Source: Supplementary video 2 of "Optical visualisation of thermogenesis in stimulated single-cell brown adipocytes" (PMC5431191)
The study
The authors test a small-molecule thermosensitive dye, ERthermAC, as a way to follow heat production in single cultured brown adipocytes, alongside other measures such as the mitochondrial potential dye JC-1.

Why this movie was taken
It follows a representative cell at close range in dye fluorescence and transmitted light together. The cells are live mouse brown adipocytes differentiated from the immortalised WT-1 preadipocyte line, stimulated with the beta-adrenergic agonist isoproterenol (10 µM). Top panel: ERthermAC (red), which accumulates in the endoplasmic reticulum; in calibration on fixed cells it is dimmer at higher temperature. Bottom panel: bright-field view of the same field. Confocal imaging, 60x objective, medium equilibrated at 25 °C; one image every 20 s for about 2 h (clock printed, h:min:s). By the methods, isoproterenol was added 5 min after imaging began; the addition is not marked in the two frames seen. Scale bars are drawn, but their length is not stated for this movie.

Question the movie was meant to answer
Do the ERthermAC signal and the appearance of the cell change after isoproterenol, and if so, when, relative to each other?

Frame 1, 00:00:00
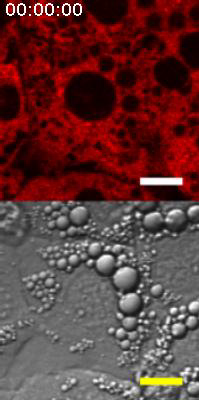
These brown adipocytes are at rest, before isoproterenol, with triglyceride stored in many lipid droplets of mixed sizes. ERthermAC fills a reticular cytoplasm, consistent with endoplasmic reticulum packed around the fat. Bright-field droplets coincide with many of the small round gaps in the dye, but the largest gap, in the central cell, lies over smooth, droplet-free cytoplasm beside the droplet chain, so it is probably the nucleus. Neighbouring cells appear to have similar nuclei, and dim seams probably mark cell borders.

From other work, isoproterenol acts on beta-adrenergic receptors, raising cAMP and activating protein kinase A. This phosphorylates perilipin and hormone-sensitive lipase and promotes ATGL activity, releasing fatty acids from droplets. Those acids fuel mitochondria and activate UCP1, which lets protons re-enter the matrix without making ATP, so respiration releases its energy as heat.

The experiment asks whether heat reaching the ER dims the dye, and how that timing relates to changes in droplets or cell shape. This frame gives only the baseline: dye brightness varies between regions, which may reflect ER density or focal depth, so it cannot be read as a temperature map. Later dimming could also come from bleaching, dye loss, or cells moving out of focus.

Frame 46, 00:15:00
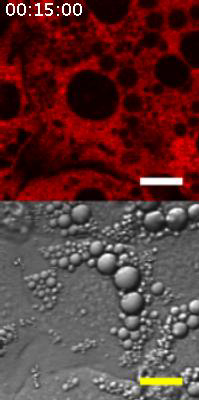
The adipocytes show no clear thermogenic response yet, although they have probably had isoproterenol for about ten minutes. Between 4:20 and 5:00 both views jump and dim by about 4%, which fits the drug being added on schedule. ERthermAC still fills the ER around the nucleus and droplets at close to its starting brightness, with no cell-wide dimming beyond that small step. The large droplets keep their size and arrangement, and the cells their outlines. Beta-adrenergic signalling to protein kinase A usually starts within minutes, so lipolysis may already be under way, but large triglyceride stores can release fatty acids without shrinking visibly this soon. In the same cell line and at the same dose, activation took 17 ± 10 min to appear in mitochondrial pH (PMC5518710), so a quiet first ten minutes is expected.

The changes are local. The dye-poor seam between the central cell and the neighbour below becomes darker and longer, largely with the jump, so it probably reflects mechanical disturbance, thinning or focus change rather than signalling. Small droplet-like clusters also appear in the thin cytoplasm, one before the addition and one after 10 min. They probably moved into view; new droplet formation cannot be excluded.

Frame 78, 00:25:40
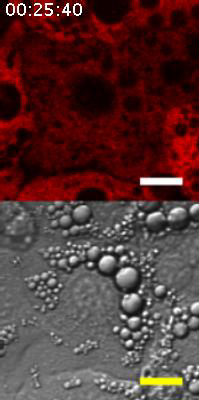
The central adipocyte and its upper-right neighbour have abruptly started losing ERthermAC signal, about 18 to 19 min after the likely isoproterenol addition. The neighbour steps down first, at 22:40 to 23:00, and is down by about a third by 25:40. The central cell starts to fall at about 23:40 and has lost over a third of its signal by 25:40, with its loss still in progress. Adjacent cells to the left, right and below stay bright, which argues against general bleaching and suggests that each cell responds on its own schedule.

The direction fits UCP1-driven heating. However, ER detail and the nuclear edge blur at the same time, while a mottled texture emerges over both nuclei, supporting their earlier identification. The cells are therefore probably also changing thickness, swelling or shifting in focus, and dye loss or an altered ER could contribute. Brightness alone does not give a temperature here.

Dimming and altered appearance are closely coupled: in each of the two cells the nuclear texture changes within about 40 s of the first drop in dye. The large droplets shift slightly and look only about 5% narrower, so any lipolysis has not visibly depleted them.

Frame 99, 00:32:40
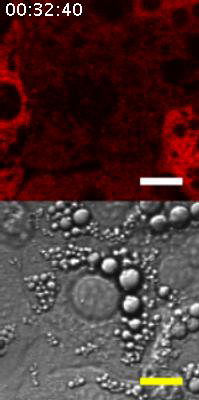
The response is spreading cell by cell: the central adipocyte loses ERthermAC signal until about 31:20, when it holds only some 30% of its earlier brightness. The upper cell fades mainly between 26:20 and 32:40, and the cell below drops abruptly from about 31:00 and is still falling. The left and lower-right neighbours stay bright, so these responses are staggered even under shared drug exposure.

In the central cell, most dimming precedes the sharp round nuclear outline, which appears around 28:00 to 29:20. The nucleus also loses its contrast against the ER signal, and the cytoplasm turns granular. Probably the cytoplasm is swelling and diluting, or the nucleus is rounding up; a focus shift could contribute.

UCP1 heating remains possible, but heat crosses cell borders within milliseconds, so minutes-long, cell-bounded differences suggest that dye loss or redistribution also contributes. In the same cell line, sudden ERthermAC loss coincides with mitochondrial depolarisation, fission and swelling (PMC5518710). The large droplets in the central chain now look 13 to 20% narrower, with darker rims. Taken literally, a third to half of their fat went in about eight minutes, which is too fast for lipolysis alone to be likely; changed refraction or focus probably explains much of it.

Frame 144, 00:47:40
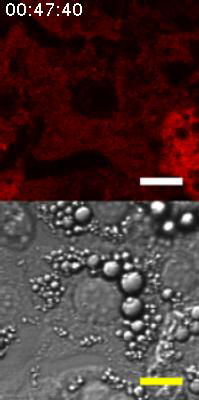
The central adipocyte now partly regains ERthermAC signal, while the response reaches more neighbours. Its signal climbs from about 30% of its pre-drop level at the trough to about half by 41:00, then holds, and its nucleus again stands out as a dye-poor gap. Partial cooling would brighten the dye, but the bright-field nuclear outline softens over the same period, so refocusing, a change in cell thickness or dye redistribution is at least as likely.

The cell below completes its fall by about 34:20. A cell at the upper-right corner dims between about 35:00 and 41:00, and its large droplets turn compact and bright with broad dark surrounds, probably as it thickens or shifts. The left adipocyte stays bright until about 43:30, then loses nearly half its signal by 47:40 and is still falling. The lower-right cell and a lower-left edge region remain clearly bright, so each cell still seems to respond on its own schedule.

Cell shape changes too. After dimming, the lower cell develops an arched edge and a visible round nucleus by 37:40, while dye-poor seams widen around the central cell, probably from retraction or thinning at its borders. The central cell's large droplets do not shrink further, and some look slightly larger, which fits an optical contribution to their earlier narrowing better than steady fat loss.

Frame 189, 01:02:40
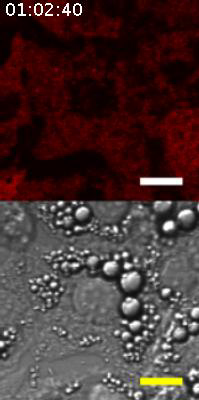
The lower-right adipocyte now loses ERthermAC signal, more than 50 minutes after the likely isoproterenol addition, while the left cell bottoms out and partly rebounds. The lower-right cell fades only slightly until about 57:40, then falls steadily, and at 01:02:40 it is still clearly brighter than the central cell and still dropping. Direct receptor signalling alone should not take this long, so each cell probably crosses its own threshold, perhaps in fatty-acid supply, mitochondrial state or membrane integrity. The central cell stays steady beside it, so this drop again cannot be read simply as shared heating.

The left cell falls to about a quarter of its pre-drop signal at 51:00, then roughly doubles from that low by 57:00, repeating the undershoot and partial rebound seen in the central cell. Brief extra heating could do this, but so could a passing change in thickness, focus or dye distribution.

Shape changes accompany the dimming. A thin dye-poor seam beside the lower-right cell is already visible by 50:00, then widens most from 57:40, while its rough refractile border smooths and individual droplets become clearer. The cell is probably flattening or retracting there. In the upper-right corner cell, droplets regain shading while some of its dye returns, supporting a focus or height change rather than lipid loss. The central cell's droplets remain large.

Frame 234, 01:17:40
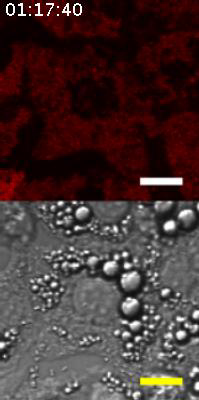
The lower-right adipocyte completes its fall and then partly regains ERthermAC signal. It keeps dropping until about 01:07, reaches roughly a quarter of its original brightness at 01:09, then rises by over half from that low by 01:17:40, to about the central cell's level. This repeats the undershoot and partial rebound of the central and left cells. Partial cooling would brighten the dye in this way, but the rebound comes as the cell's shape is settling, so a change in thickness, focus or dye distribution could do the same.

The refractile ridge along its border fades over about the same minutes as the dye reaches its low, and its droplets become separate and sharply shaded. The cell probably finishes flattening or relaxing as the dye bottoms out. Its largest droplet looks brighter and more compact, but this accompanies the shape change, so a height or focus shift explains it better than lipolysis.

The central cell stays dim, with large droplets essentially unchanged, while the left cell fades again after its earlier rebound. The seam between these two gradually becomes more continuous, probably through slow retraction or thinning at their border.

No cell returns to its original brightness. Sustained UCP1 heating could hold the dye down, but so could lasting dye loss or ER change. The lower-left region remains bright, again arguing against uniform bleaching.

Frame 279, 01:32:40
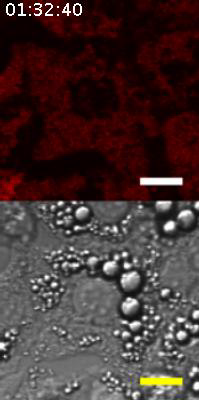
The adipocytes have settled into a plateau: no cell drops abruptly and none returns to its original ERthermAC signal, nearly 90 minutes after the likely isoproterenol addition. The lower-right cell's partial rebound levels off by about 01:25. Elsewhere the dye drifts only slightly lower, by a few percent in the central and upper cells, and the central ER signal becomes a little patchier. This drift is slow, unlike the earlier steep, cell-by-cell losses. In the wider view of the same recording, cells that never dropped keep their brightness, so bleaching alone is a poor explanation; gradual dye leakage or ER change in the cells that responded is more likely. The lower-left region remains the brightest.

Cell form is also stable. Nuclei, borders and dye-poor seams persist, so the earlier retraction or thinning has neither reversed nor clearly advanced. The large droplets keep their size and position, but this does not exclude lipolysis: a 10% loss of volume would shrink a droplet's diameter by only about 3%, and re-esterification could replace some of the released fatty acids. The plateau cannot separate sustained UCP1 heating from lasting dye loss or ER change.

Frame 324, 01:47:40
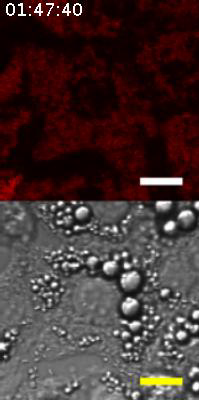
The adipocytes remain on their plateau more than 100 minutes after the likely isoproterenol addition, with no new abrupt loss of ERthermAC and no further rebound. Slow dimming continues in the cells that responded: the central cell's ER signal becomes fainter and patchier, so its nucleus stands out less, and the left and lower-right cells lose somewhat more. The lower-left region, still the brightest, hardly changes, and unresponsive cells in the wider view of the recording also hold their signal. Gradual leakage or slow ER reorganisation therefore explains this drift better than bleaching.

Nuclei, dye-poor seams and large droplets hold their form, so the earlier shape change looks lasting and fat stores are not visibly depleted.

A cell this small sheds heat almost at once, so thermal dimming would have to be maintained by continuous UCP1-driven respiration and should reverse when respiration slows. The earlier partial rebounds could reflect such slowing, but they were tied to shape changes. The remaining deficit means either that thermogenesis persists or that the dye or ER changed lastingly. Identically imaged unstimulated cells, and mitochondrial potential measured in the same cells, would help separate these.

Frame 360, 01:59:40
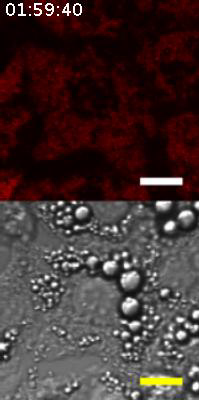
The adipocytes end the recording on the same plateau, almost two hours after the likely isoproterenol addition. ERthermAC drifts slightly lower again and the central cell's nucleus stands out less from its fading ER, but no cell drops abruptly or recovers. The lower-left region remains brightest, though it too fades by about a tenth. Droplets, nuclei and border seams keep their form, so the cells stay intact in outline with no new sign of fat depletion.

Over the whole movie, each responding cell lost its dye signal in a steep step at its own time, from about 18 to over 50 minutes after the likely addition, with changes in shape or cytoplasmic texture close to or shortly after it. The central, left and lower-right cells overshot to roughly 25 to 30% of their earlier signal, then partly rebounded. This fits a threshold-like switch in each cell, probably metabolic, followed by settling of the cell or its dye. UCP1 heating may contribute, but one kelvin in a single cell is estimated to need about a thousand times the heat power measured in stimulated brown adipocytes (PMC7242542). A lasting change in dye retention, mitochondrial state or ER structure therefore probably accounts for much of the loss.

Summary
Brown adipocytes store triglyceride in droplets. From other work, isoproterenol raises cAMP through beta-adrenergic receptors, protein kinase A drives lipolysis, and fatty acids fuel mitochondria and activate UCP1, releasing respiratory energy as heat.

Here the resting cells held ERthermAC in ER surrounding nuclei and droplets. A small jump in both views at 4:20–5:00 fits the scheduled drug addition, and dye brightness changed little more by 15:00. The upper-right cell stepped down from 22:40 and the central cell from 23:40. The upper cell followed at 26:20–33:00, the lower cell at 31:00–34:20, an upper-right corner cell at 35:00–41:00, the left cell at 44:00–49:20 and the lower-right cell at 58:20–01:06:40. A lower-left edge region stayed bright. Nuclei, cytoplasmic texture and borders changed around these drops. The central, left and lower-right cells fell to about 25–30% of their earlier signal, then rebounded to about half within 5–15 minutes. No cell returned to baseline, and responders faded slowly to 01:59:40.

UCP1 heating may contribute. However, neighbours exchange heat quickly, so minutes-long differences bounded by cell borders suggest that dye redistribution or loss, mitochondrial changes or altered ER also matter. Bleaching is unlikely to be the main cause, since unresponsive cells in the wider view of this recording kept their brightness for two hours.

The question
Yes, both change after the addition, and they are closely coupled within each cell. In the upper-right and central cells, nuclear mottling begins within about 40 s of the first dye drop; the central cell's sharp nuclear outline follows at 28:00–29:20, when most dye is lost. The lower cell's arched edge and visible nucleus follow its drop, by 37:40. In the lower-right cell a thin seam precedes the steep drop (50:00), widens with it from 57:40, and the border ridge fades as the dye reaches its low near 01:09. No single order therefore fits all cells.

The movie answers timing partly: focus and thickness changes affect both channels. Without an unstimulated control it cannot by itself establish that isoproterenol caused the changes, or that dimming means heat. In other work on this cell line, isoproterenol at this dose triggered a mitochondrial pH switch after 17 ± 10 min and vehicle did not over 60 min; sudden ERthermAC loss accompanied that switch (PMC5518710).

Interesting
First, neighbouring cells drop over 30 minutes apart, although each steep drop lasts only minutes. The staggering is clear; a metabolic threshold is a guess. A cell in the study's JC-1 movie supports it: mitochondrial signal starts to change at 12–13 min, and darker-rimmed droplets and retraction follow at about 14–20 min. Imaging cAMP, mitochondrial potential and ERthermAC together, with vehicle, UCP1-deficient and low-light controls, would test it.

Second, the dye undershoots and partly rebounds while nuclei become distinct and dye-poor seams widen and persist. This could mean a burst of heat that subsides, or swelling, then retraction and dye redistribution. I am confident of the rebound, but not its mechanism. Z-stacks with membrane and nuclear labels, a temperature-insensitive ER marker and a viability dye would separate these.

Third, large droplets in the central chain look 13–20% narrower by 31–33 min, with darker rims, then change little. As real fat loss this would be a third to half of their volume in minutes, so optical change is more likely, with some lipolysis possible. Neutral-lipid z-stacks, glycerol release and an ATGL inhibitor would test it.

